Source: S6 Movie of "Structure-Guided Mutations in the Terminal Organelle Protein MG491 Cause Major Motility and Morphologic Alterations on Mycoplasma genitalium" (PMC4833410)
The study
M. genitalium is a very small, wall-less bacterium. It has a membrane protrusion, the terminal organelle, involved in adhesion and gliding on solid surfaces. The authors solved the crystal structure of MG491, a proposed component of this organelle's cytoskeleton, then put altered versions of the gene into cells lacking MG491 and examined them.

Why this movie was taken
It is one of a set filming wild type and several MG491 variants under the microscope. This strain, mg491-ΔNt, makes MG491 without its N-terminal region (residues 1-61). An undiluted culture was grown overnight on a coated chamber slide and given fresh medium before filming at 37°C and 5% CO2. Single greyscale panel, transmitted light (looks like phase contrast), no fluorescent marker; nothing but the scale bar is labelled. The methods give one image every 2 s for 2 min, which fits the 61 frames; no clock is printed. Scale bar 5 µm.

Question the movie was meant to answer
What do cells with this version of MG491 look like, and what, if anything, do they do on the surface over two minutes?

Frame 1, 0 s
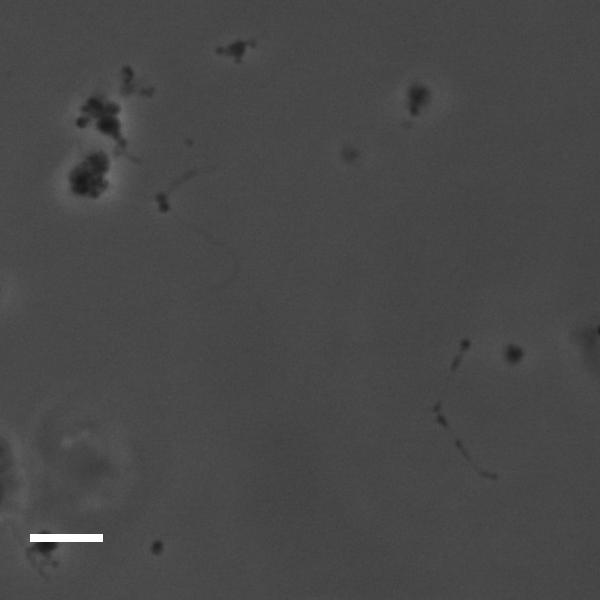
Each dark body is probably one *M. genitalium* cell or a few together. Without a wall, the cell depends on its membrane and internal cytoskeleton for shape. In wild type, the terminal organelle makes one pole of a flask-shaped cell: adhesins on its surface grip the substrate, and its cytoskeletal core is needed for gliding, with the organelle in front. In the relative *M. pneumoniae*, cells lacking the MG491 counterpart, P41, can lose their organelles, which glide away from the cell body, so this protein is thought to help anchor the organelle's base. The movie asks whether MG491 without residues 1-61 can still do that job.

The cells start in an irregular state. A few lie alone, while others are packed into clumps about 3 µm across. Several small bodies are strung along fine threads, including a chain roughly 10 µm long and a very faint thread curving away from a small pair of cells. That is many times a normal cell length, so the threads are probably membrane drawn out between bodies that moved or divided without separating cleanly; detached or dragging organelles could be among them, but phase contrast cannot identify an organelle. Blurred bodies are probably above the glass. One frame cannot show which cells are gliding.

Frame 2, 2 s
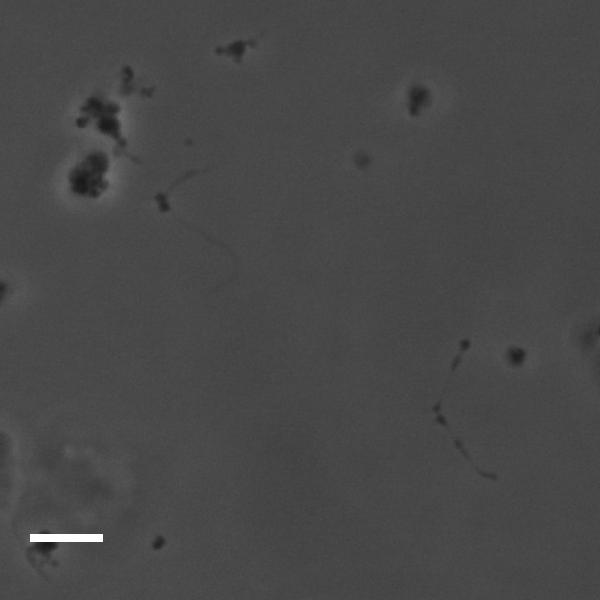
In this first interval the anchored cells stay put while the loose ones move. The clumps, the beaded chain and the pair with its curved threads keep their positions, so none has glided detectably, and the threads have neither lengthened nor snapped.

The blurred body in the open area shifts about 0.9 µm in 2 s. Wild-type *M. genitalium* glides at about 0.15 µm/s in other work (PMC2759538), so this is too fast for ordinary gliding. It is probably a cell or small clump floating above the glass, carried by Brownian motion or flow, as may be the body that now enters at the field's edge.

Two isolated bodies are less clear. The one near the scale bar moves about 0.3 µm and now looks elongated, perhaps two joined cells turning, and the round body beside the chain also shifts about 0.25 µm. Both speeds are within the gliding range, but a loosely tethered cell would jiggle this far too. In the wild-type movie of this study, gliders trace smooth curves, often loops about 1 µm wide, so ending up near the start does not rule gliding out. Steps that keep or gently turn their direction would support it; steps that reverse every few seconds would not.

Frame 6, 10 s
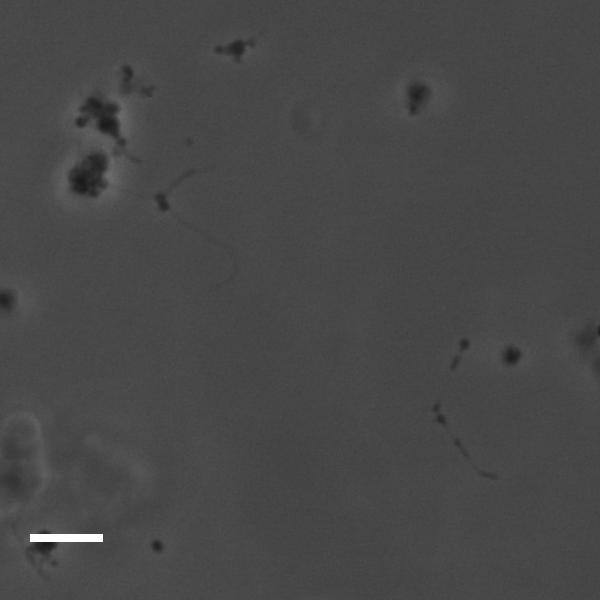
Over these 8 s the attached cells still do not glide. The packed clumps, the beaded chain and the pair with its curved threads hold position. The pair's lower thread looks sharper now, but its course is unchanged, so this is probably focus rather than growth. In the wild-type movie a glider typically ends such an interval 0.6-0.8 µm away, even on a curved path.

The isolated body near the scale bar moves to and fro by 0.1-0.3 µm per step, ending about 0.2 µm from where it was. This favours a loosely tethered cell over a glider. The round body beside the chain ends about 0.3 µm closer to the chain, but it jogs sideways and back by about 0.2 µm on the way. A glider would hold or gently turn its heading, so this one also looks more like a body on a slack contact.

The floating body, if it is the same one, travels nearly 5 µm and fades out of focus. Two larger blurred masses drift the opposite way, so one uniform current cannot carry them all.

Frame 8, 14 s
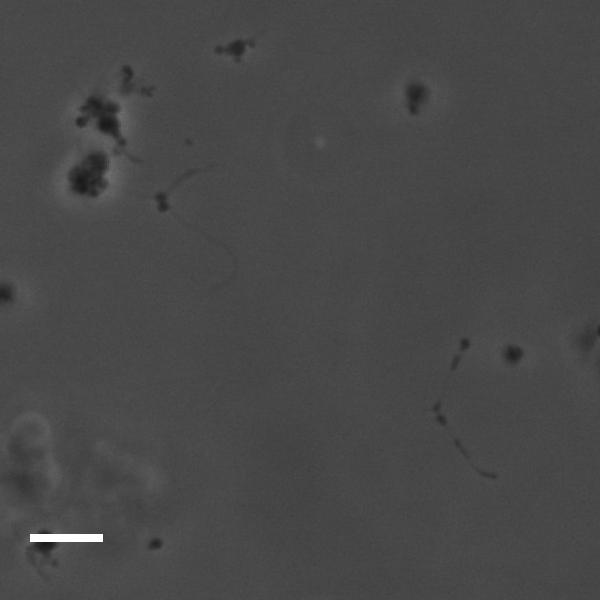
The attached cells still show no gliding, and the best candidate now looks weaker. The round body beside the chain stops creeping toward it and shifts about 0.1 µm the other way, well short of the 0.4-0.6 µm expected of a wild-type glider in 4 s. A loose tether explains that reversal better than gliding. The body near the scale bar also moves only 0.1-0.2 µm but goes from round to elongated again, as two joined cells rocking about a contact point would.

The pair stays fixed while its upper thread becomes visible further out. The lower thread does not change course, so the upper one has probably flexed or come into focus rather than grown.

The faint floating body, if still the same one, reverses direction and covers roughly 2 µm in the last 2 s, which favours Brownian motion over a steady current. The two larger blurred masses keep drifting together at about 0.2 µm/s. Above the glass, that is probably slow local flow rather than gliding.

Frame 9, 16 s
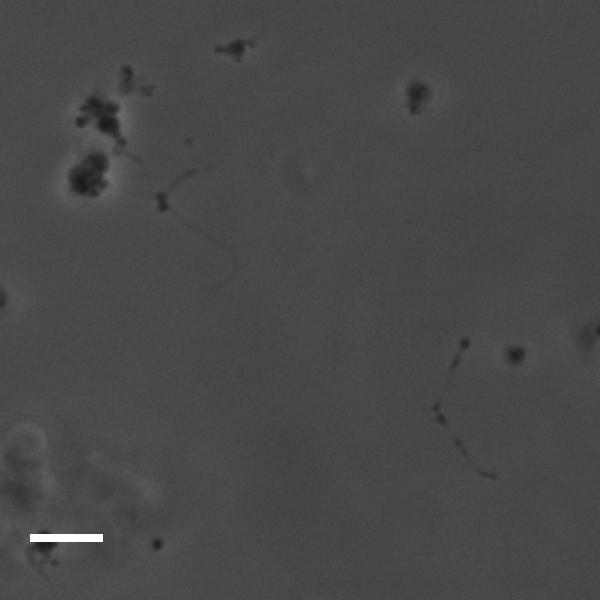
The attached cells still show no gliding, and the best candidate weakens further. The round body beside the chain moves about another 0.2 µm away from it, undoing much of its earlier approach, as a body held by a loose tether could. The body near the scale bar goes from elongated back to round while shifting only 0.1-0.2 µm, consistent with two joined cells rocking in place. The clumps, chain and pair hold position, and the pair's threads keep their attachment and general course.

The suspended material shares a direction for this one step. The two large blurred masses move about 0.8 µm together, the blurred body at the field's edge slips out roughly the same way, and the faint one in the open area moves about 2 µm that way too. Local flow could do this, but 2 µm is also an ordinary 2 s step for a freely diffusing body of about cell size, so a single shared step may be chance. It therefore gives no measure of a force that the attached cells withstand; what shows that they stick is simply that they stay in place while unattached bodies wander.

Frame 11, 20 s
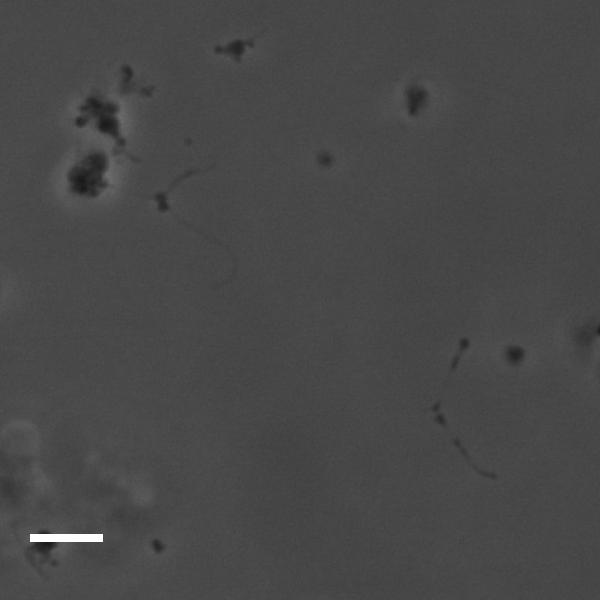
The pair of cells near the scale bar turns in place without travelling. It appears round, then elongated, then elongated again at roughly 70° to that axis, while its centre shifts by no more than about 0.2 µm at a time. Two joined cells pivoting on a loose contact would do this, whereas a wild-type glider would have covered 0.4-0.6 µm, led by its organelle. The isolated small clump far from the others also changes outline and shifts about 0.3 µm, so it is probably weakly held and rocking too. The round body beside the chain barely moves, and the chain, packed clumps and threads hold position.

The faint floating body, if still the same one, comes into focus and moves about 1.7 µm in 2 s, roughly opposite to the large masses, which drift only about 0.4 µm over the interval. A free body of about cell size should diffuse about 2 µm in 2 s, so Brownian motion is enough to explain it.

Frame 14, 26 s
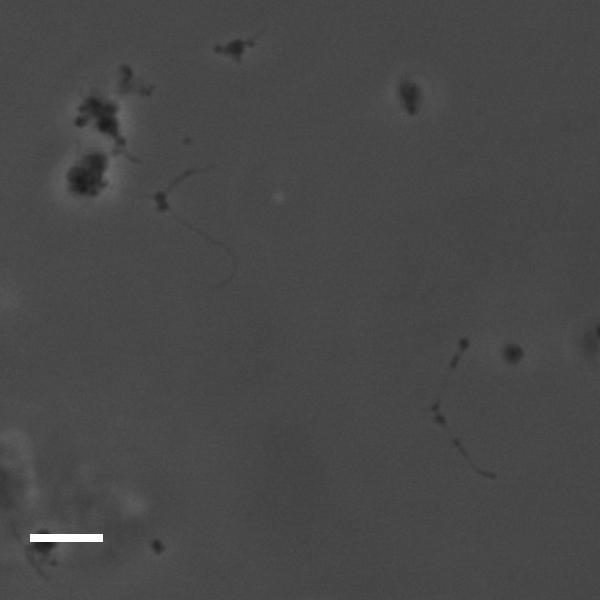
The cells on the surface still stick without gliding; the isolated small clump moves furthest, but not like a glider. It shifts no more than about 0.3 µm over 4 s, then jumps back about 0.5 µm in 2 s while its long axis swings round. A sudden reversal with rotation fits a few cells pivoting on a weak, small contact, whereas a gliding organelle would pull steadily along a smooth path.

The pair near the scale bar changes behaviour. In the first 20 s it turned and shifted by 0.1-0.3 µm every 2 s; now its orientation is steady and its steps are below about 0.1 µm. A second contact, perhaps made by the other cell, would stop a pivot in this way, so the pair has probably gripped more firmly rather than merely paused. The round body by the chain only jitters by about 0.1 µm. The chain, packed clumps and pair with threads hold position.

The floating body, if still the same one, takes uneven steps of roughly 3, 2.5 and 1 µm and changes from dark to bright as it leaves focus, as a freely diffusing cell would. The brighter part of the large blurred masses jogs back and forth by about 0.7 µm, so their slow drift is overlaid by jostling.

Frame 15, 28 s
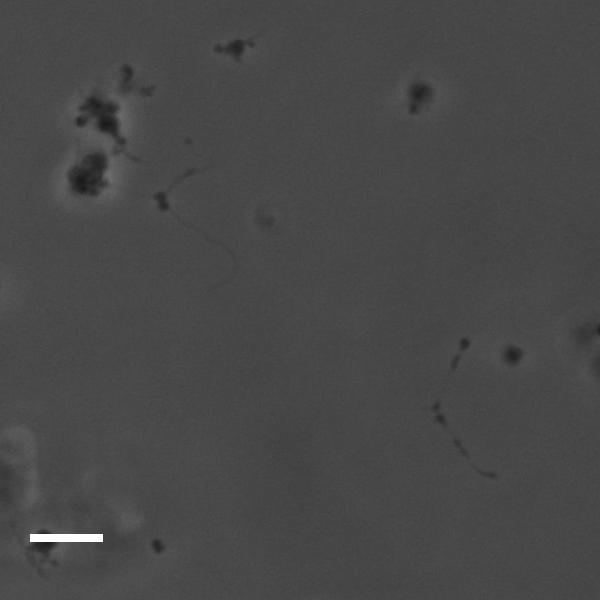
The isolated small clump now shows where it is probably held. Its bulky, blurred part swings about 0.8 µm to the side, while the narrower tip moves no more than about 0.2 µm. That supports the pivot suggested in the last note: one or a few cells at the tip probably grip the glass, and the rest hang free above it, rocked by Brownian motion. A gliding organelle would have carried the attached tip forward, so this swing, although faster than normal gliding, is not evidence of it.

The other attached cells stay put. The round body by the chain moves about 0.1 µm, the pair near the scale bar keeps its orientation, and the chain and packed clumps hold position. The paired cells' lower thread differs only slightly at its faint far end, so flexing or focus is enough to explain it.

The floating body, if still the same one, steps about 1.8 µm and turns from bright to dark, crossing focus again as free diffusion predicts.

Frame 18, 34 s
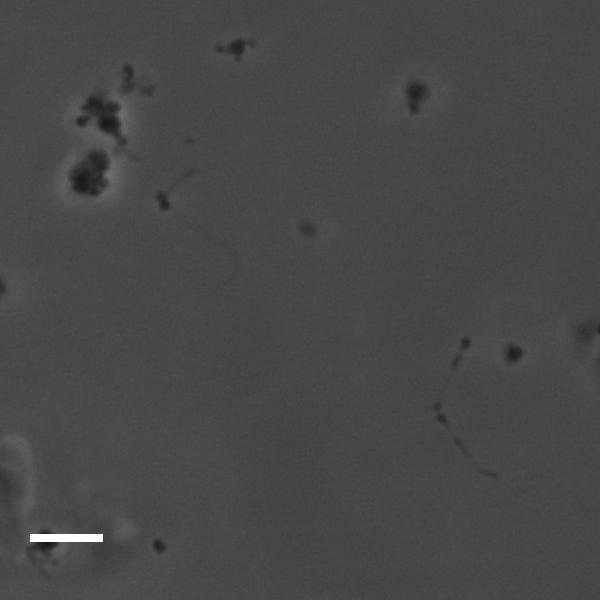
The attached cells still do not glide, and the isolated clump gives the clearest support for a pivot. Its narrow tip stays within about 0.1 µm while the bulky part swings back by 0.2-0.3 µm, again as if the cells at the tip grip the glass and the rest hang free. A wild-type glider would have travelled 0.6-0.9 µm. The round body beside the chain and the pair near the scale bar move no more than the roughly 0.1 µm shift shared by the other attached cells, which is probably stage drift.

The threads fade together as the packed clumps sharpen into many small, rounded bodies, so focus has moved and the threads have not retracted. Such clusters may form when cells that cannot glide fail to disperse after division, but they could also have settled as clumps.

The floating body, if still the same one, barely moves for 2 s, then steps about 3 and 2 µm in different directions, as diffusion allows.

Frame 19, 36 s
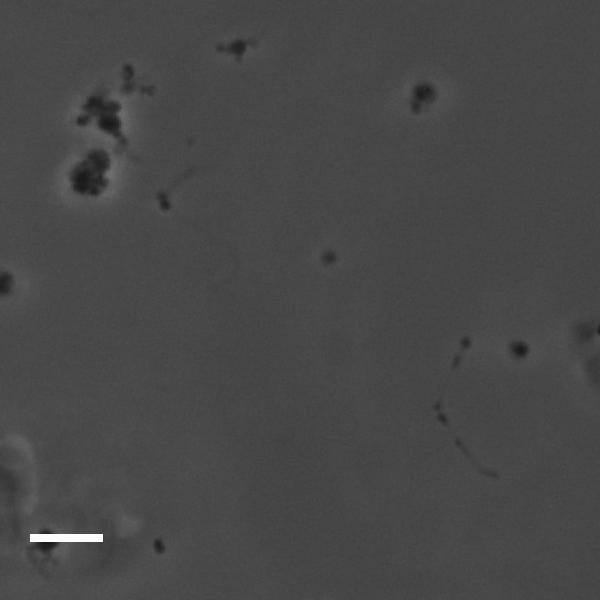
The round body beside the chain makes its largest step yet, about 0.4-0.5 µm away from the chain in 2 s, after barely moving over the previous 6 s. A wild-type glider would cover 0.2-0.3 µm in that time, so this is too fast for average gliding, though one interval cannot exclude a brief spurt. A cell or small clump swinging on a slack tether, perhaps after part of its contact gave way, is more likely. Coming back would not by itself settle this, because wild-type gliders in this study also return, but by curving round over roughly 20 s. If it is gliding, its next steps should keep or gently turn this heading; if tethered, it should stop or reverse abruptly.

The isolated clump's bulk swings about 0.4 µm while its tip shifts about 0.1 µm, again more a pivot than travel. The chain, packed clumps and pair with threads hold position.

The floating body, if still the same one, steps about 2.4 µm and sharpens, as diffusion toward the focal plane would produce. A dark body is still cut by the field's edge.

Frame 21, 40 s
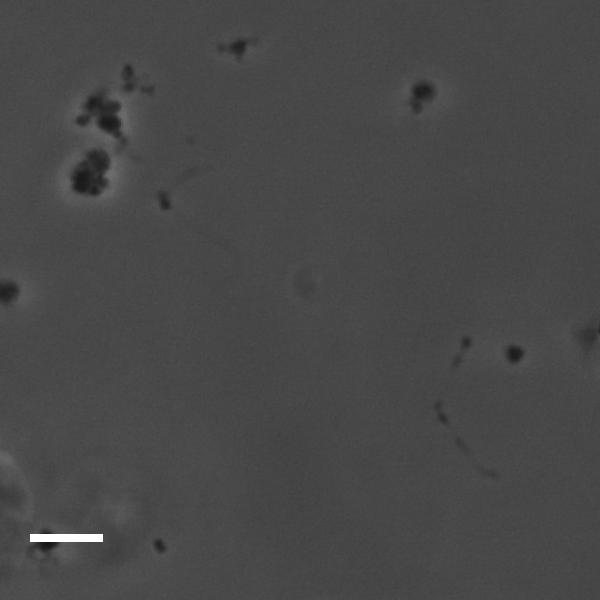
The round body beside the chain behaves as a tethered body would: it reverses at once. It moves about 0.2 µm in the first 2 s and 0.3 µm in the next, both almost directly against the previous outward step, cancelling it within 4 s. That averages about 0.12 µm/s, the speed of gliders in the wild-type movie, so speed alone cannot decide. Direction can: those gliders also return near their starting points, but by turning about 30° every 2 s around a smooth loop, not by backing up. A body jostled on a slack contact fits better.

The isolated clump's bulk swings 0.2-0.3 µm and returns while its tip stays within about 0.1 µm, again a pivot. The chain, packed clumps and pair near the scale bar stay put. The threads fade together, as a change of focus would produce.

The floating body, if still the same one, steps about 0.5 and then 2.8 µm, blurring as it leaves focus. One large blurred mass slips about 1 µm toward the field's edge while a brighter patch nearby moves differently, so they do not share one uniform flow.

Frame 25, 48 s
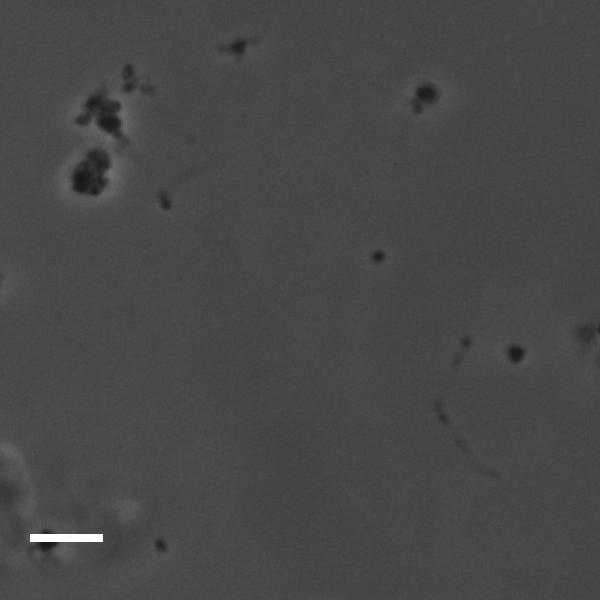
The isolated clump gives the clearest case yet of a body held at a small contact. Its bulk swings to one side and back at every 2 s step, by 0.4-0.7 µm each time, while its tip stays within about 0.2 µm. Each reversal cancels the one before, as thermal jostling of a hinged load would do; a wild-type glider would have travelled 0.8-1.2 µm in these 8 s.

The round body beside the chain also hovers: its steps of about 0.2-0.35 µm change direction and leave it only about 0.1 µm from its start, further supporting a slack tether. The chain, packed clumps and both small pairs hold position.

The dark body at the field's edge slips out, returns and leaves again, so its earlier entry was not steady drift. The floating body, if still the same one, moves about 5 µm overall in uneven steps of roughly 0.6-2.5 µm while passing through focus, still within what diffusion allows.

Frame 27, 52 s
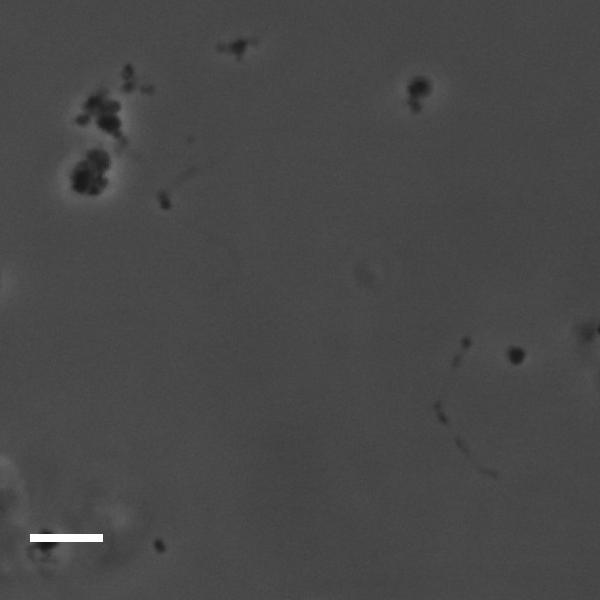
The isolated clump's swing now loses its alternating pattern but keeps its pivot. Its bulk moves about 0.3 µm and then 0.5 µm, on a path that carries it sideways and then further out from its tip, while the tip stays within about 0.15-0.2 µm. Thermal motion needs no regular rhythm, so the side-to-side swings in the last note were probably chance. The bulk also lies slightly further from the tip and looks better defined, as if it has tilted toward the focal plane around its contact.

The other attached cells still do not glide: the round body beside the chain goes out and back by about 0.15-0.25 µm, and the chain, packed clumps and small pairs hold position. Both threads of the far pair can be followed a little further, without changing course, which focus explains better than growth.

The floating body steps about 1.2 µm, then, if it is the faint ring seen at 52 s, about 2.6 µm in nearly the opposite direction, leaving focus as a diffusing cell would.

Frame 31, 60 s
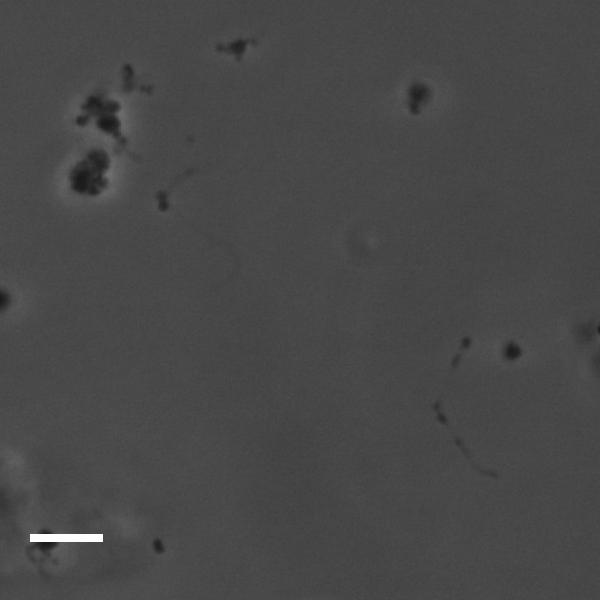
Sharper focus now shows that the threads that faded at 34 and 40 s never retracted. The far pair's upper thread has a darker stretch along it, its lower thread can be followed to its curved end, and much of the chain's beads are joined by one continuous strand, all along their earlier courses. Thin membrane bridges between incompletely separated cells remain the likeliest reading. The far pair turns by about 10° between 54 and 58 s, moving each cell by only about 0.1 µm, while both threads stay connected; its centre does not travel.

The isolated clump reverses its earlier outward tilt: its bulk settles 0.3-0.4 µm back toward the fixed tip and blurs, as a hinged load rocking out of focus would. The round body jitters by 0.1-0.2 µm for 6 s, then moves about 0.25 µm toward the chain, another step with no steady heading before it. A wild-type glider would have covered about 1 µm of curved path, so halfway through the movie no attached cell has glided convincingly.

The floating body crosses focus with steps of about 0.5-2.5 µm, as diffusion allows, and a dark body reappears at the field's edge.

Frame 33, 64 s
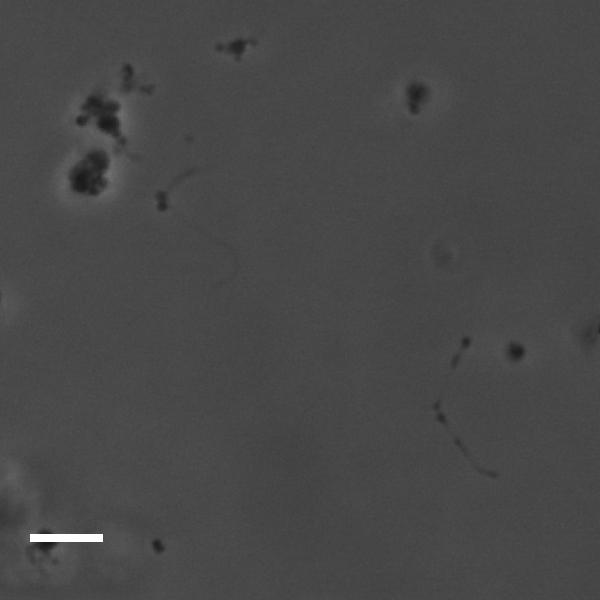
The chain again shows itself as a single connected structure. The faint strand bridging the gap between its upper and middle bodies has been there since the first frames and keeps its course, so membrane probably links all of the bodies and the link is stable. The far pair's upper thread shows a smooth, slightly thickened stretch. The pair keeps the orientation it reached by 58 s and does not rock back, so that small turn looks like a change of resting position rather than another swing.

The round body steps about 0.35 µm away from the chain, then about 0.25 µm sideways, a sharp change of heading that does not look like gliding. The isolated clump's bulk swings 0.2-0.3 µm and partly returns around its fixed tip. No attached cell glides.

The floating body, if still the same one, steps about 4 µm and then 1.7 µm. Occasional steps that long are expected when a body diffusing about 2 µm per 2 s is watched for a minute, so no flow is needed. The dark body at the field's edge leaves again.

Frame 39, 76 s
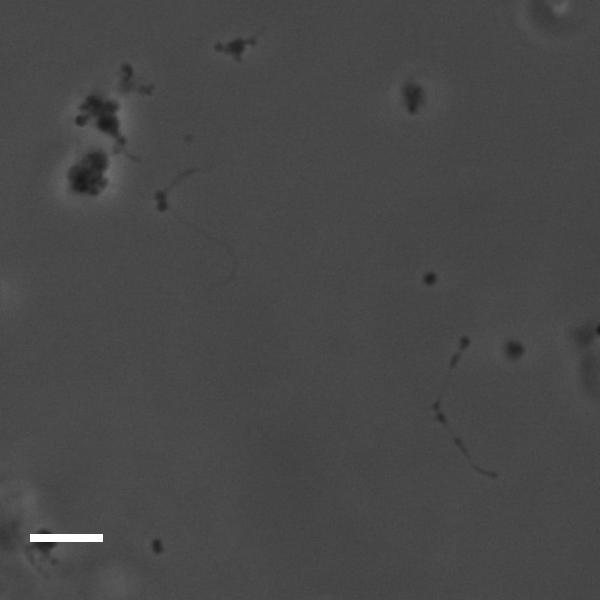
The cells on the glass still grip without gliding. A wild-type glider would have covered 1.2-1.8 µm of path in this interval, mostly by looping, and would typically have ended 0.4-0.8 µm away on a smooth course. The isolated clump's bulk swings out about 0.5 µm by 72 s and comes back over the next 4 s, while its tip stays within about 0.1-0.2 µm, the same hinge as before. The round body hovers within about 0.3 µm, with steps that keep changing direction, and the pair near the scale bar holds still, turning only slightly.

Sharper focus supports membrane continuity. The strand between the chain's upper and middle bodies stands out again, the far pair's lower thread can be traced almost back to the pair, and a fine thread also projects from a packed clump. Incompletely separated cells would explain all three, though a thread alone does not show how it formed.

The floating body, if still the same one, takes steps of about 1-2.6 µm in changing directions, as diffusion predicts, then sharpens into a compact, cell-sized body. It may be near the glass; staying put would suggest attachment. Other blurred bodies drift in at the field's edges.

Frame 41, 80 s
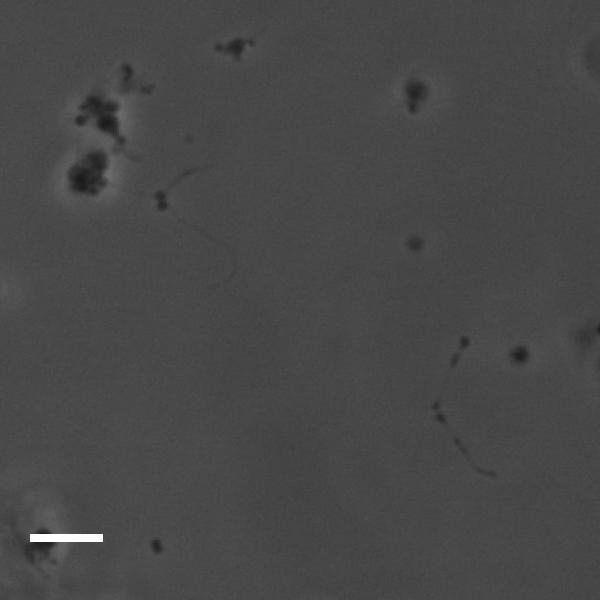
The floating body fails the attachment test from the last note. It leaves focus and moves about 2 µm, then 2.3 µm in a quite different direction, so if it approached the glass, it did not stick. A blurred body near the opposite edge slides nearly 3 µm in 2 s and then mostly leaves view. Its wide ring around a compact centre resembles the floating body's own out-of-focus image, so the ring probably shows its height above the glass rather than its size. A small free body can diffuse this far, and no flow need be invoked.

The attached cells still do not glide. The round body barely moves, then steps about 0.4-0.5 µm away from the chain in 2 s, like its step at 36 s, which it later reversed; slack-tether motion remains likelier. The isolated clump's bulk swings back by about 0.25 µm and then shifts 0.1-0.2 µm outward over its nearly fixed tip, which supports the hinge.

The far pair's upper thread can be followed further outward, and a faint strand runs from the pair toward a packed clump, as it also seemed to in the sharpest early frames. Focus explains its return better than growth.

